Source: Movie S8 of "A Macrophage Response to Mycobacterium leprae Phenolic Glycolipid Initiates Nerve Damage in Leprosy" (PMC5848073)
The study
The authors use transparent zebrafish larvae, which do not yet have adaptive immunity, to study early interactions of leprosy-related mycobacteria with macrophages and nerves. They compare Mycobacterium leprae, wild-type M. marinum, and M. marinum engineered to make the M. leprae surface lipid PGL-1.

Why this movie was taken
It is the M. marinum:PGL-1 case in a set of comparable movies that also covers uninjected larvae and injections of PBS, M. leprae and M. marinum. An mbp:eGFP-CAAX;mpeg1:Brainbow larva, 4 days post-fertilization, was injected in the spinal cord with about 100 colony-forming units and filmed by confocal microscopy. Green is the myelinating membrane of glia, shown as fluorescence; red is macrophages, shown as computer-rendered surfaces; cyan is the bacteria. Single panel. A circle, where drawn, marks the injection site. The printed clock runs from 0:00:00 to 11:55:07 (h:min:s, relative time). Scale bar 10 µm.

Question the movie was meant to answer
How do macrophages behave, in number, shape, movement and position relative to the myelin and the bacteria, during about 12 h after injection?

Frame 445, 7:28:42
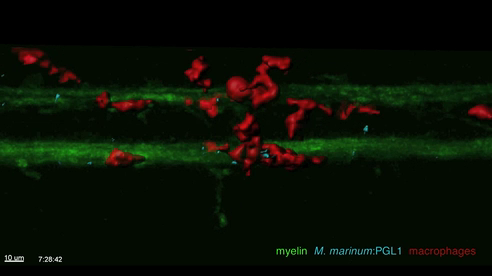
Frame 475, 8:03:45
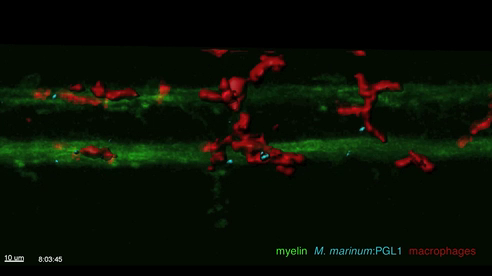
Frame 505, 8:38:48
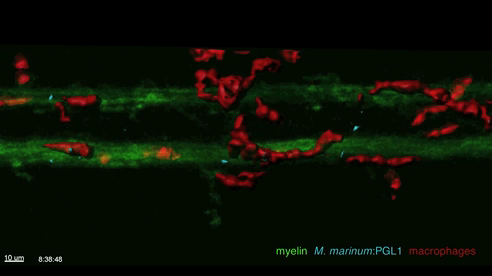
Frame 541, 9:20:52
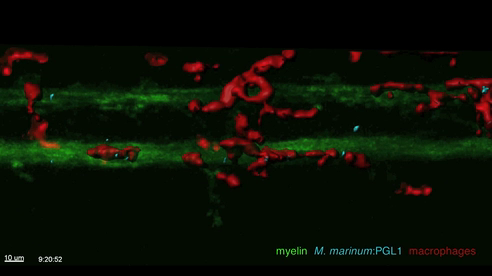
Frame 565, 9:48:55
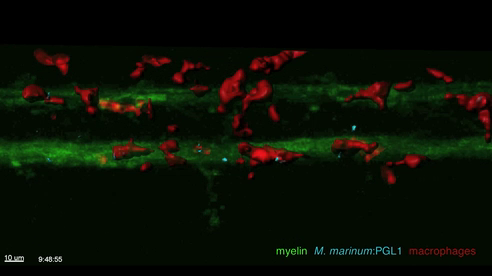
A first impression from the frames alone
A macrophage picks up bacteria on myelin and shuttles them back and forth along the tract. Seen: a macrophage curls onto a bacterium at 7:07 and the bacterium is no longer visible. Specks lie inside the cell's outline from 7:35 and move with it up to about 25 µm, reversing direction, while a free bacterium nearby stays put. Inference: this fits uptake without sequestration, so the tract could act as a route for local spread. Macrophages are known to carry mycobacteria; whether myelin guides it here is a guess.

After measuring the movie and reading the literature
Macrophage carries swallowed bacteria back and forth along nerve tract
One immune cell on the fish spinal cord's insulated nerve tract appears to swallow one or two bacteria and carry them to and fro for about two hours, which is the infected-macrophage patrolling the authors had already described and flagged with an arrow on this cell.

This is one cell in one larva. Whether the bacteria are truly inside it, whether myelin guides it and whether such runs spread infection cannot be tested here: surfaces are opaque, depth is lost, and there is no off-myelin comparison.

On the left ventral myelin tract a macrophage curls over a bacterium at about 7:07. That bacterium had lain nearly still for the preceding time points and is not seen separately afterwards; a bright speck later appears within the cell's outline. A second free bacterium beside the cell also vanishes, and two specks later accompany it. The long pause is a frozen frame for the authors' arrow.

Over 21 time points the main speck covers 31 µm of tract but only 15 µm net, with 3 to 8 reversals depending on the step counted. It follows the cell's midpoint (r = 0.88), and does so on both sides of a doubtful step (0.87 and 0.88); a free bacterium does not (-0.31). The first reader's own refutation, static specks uncovered in turn, fails: none of 20 spots the cell had cleared kept a speck, while the same measure finds the free bacterium 18 times in 18. Against a neat story, the speck jumps 18 µm at 517-523 next to a second cell, so a hand-over is possible, and cell limits were partly set by eye. The cell then joins others nearer the injection site.

In the M. leprae movie a bacterium runs back and forth over a longer stretch, but the cell is rendered beside it at only 27 of 38 time points. In the wild-type M. marinum movie a macrophage carries a clump beside the tract and away, without a long reversing run. So carriage appears in 2 of 2 comparable movies and a long reversing run in 1 of 2. The uninjected movie had too few macrophages on the tracts to score.

The best explanation is ordinary: a patrolling macrophage ate stray bacteria and kept patrolling. The paper says so in its text, in this movie's legend, and in Fig 5C; Fig 5E's speeds of about 1 µm/min fit the 0.75 here. The arrow marks this cell. Macrophages carrying M. marinum into tissues are older still. Only the reversing track is left as new detail, and its meaning is untested.

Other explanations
1. Different static bacteria unmasked in turn (about 3%): for, the opaque surface hides specks and their brightness flickers; against, 0 of 20 cleared spots kept a speck, and co-motion holds in both segments.
2. Bacteria at another depth, chance overlap (about 3%): for, one projected view; against, step r = 0.89, free speck r = -0.31.
3. Bacteria attached outside rather than engulfed (10-15% within the carriage account): cannot be tested with rendered surfaces.
4. Hand-over between two cells at 517-523 (about 15-20%): for, 18 µm step, adjacent cell; against, two specks before and soon after the gap. Carriage would still hold on each side.
5. Field or sample drift: rejected; the free speck has an SD of 0.7 µm after correction.
6. Myelin guidance or a spread route (about 15%): the cell does stay along the tract, but a tract-shaped crawl space gives the same picture; small net travel speaks against spread.

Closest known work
Nearest: PMC5848073 (opened; the source): the same behaviour, in this movie and in Fig 5C. What is left: only the track of this one cell, with its reversals and small net travel. PMC524251 (opened at matching passages): macrophages phagocytose M. marinum in zebrafish embryos and migrate with it into tissues; no myelin. PMC5853370 (opened at matching passages): adult zebrafish M. leprae granulomas; nerves could not be assessed. PMC6746390 (not opened, abstract): 'shuttling' means fungal spores passing from neutrophil to macrophage, a different event. PMC4553390 (not opened, abstract): motile microglia in uninjured zebrafish spinal cord; no bacteria.

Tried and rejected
Automatic red segmentation broke up the cell when it turned semi-transparent orange, so intervals were finished by eye; specks of amplitude about 18-25 on the cell are surface highlights and were not used. Unmasking and drift were tested and rejected. My first coarse reading of S7 as having no clear case was too negative: the close-up shows carriage, though no long reversing run. The uninfected comparison was tried in mmc5: few macrophages in its 5 h, mostly off the tracts, so reversing of uninfected cells could not be scored. mmc6 was viewed only as a sheet and not tracked. Searches gave no closer paper than the source.

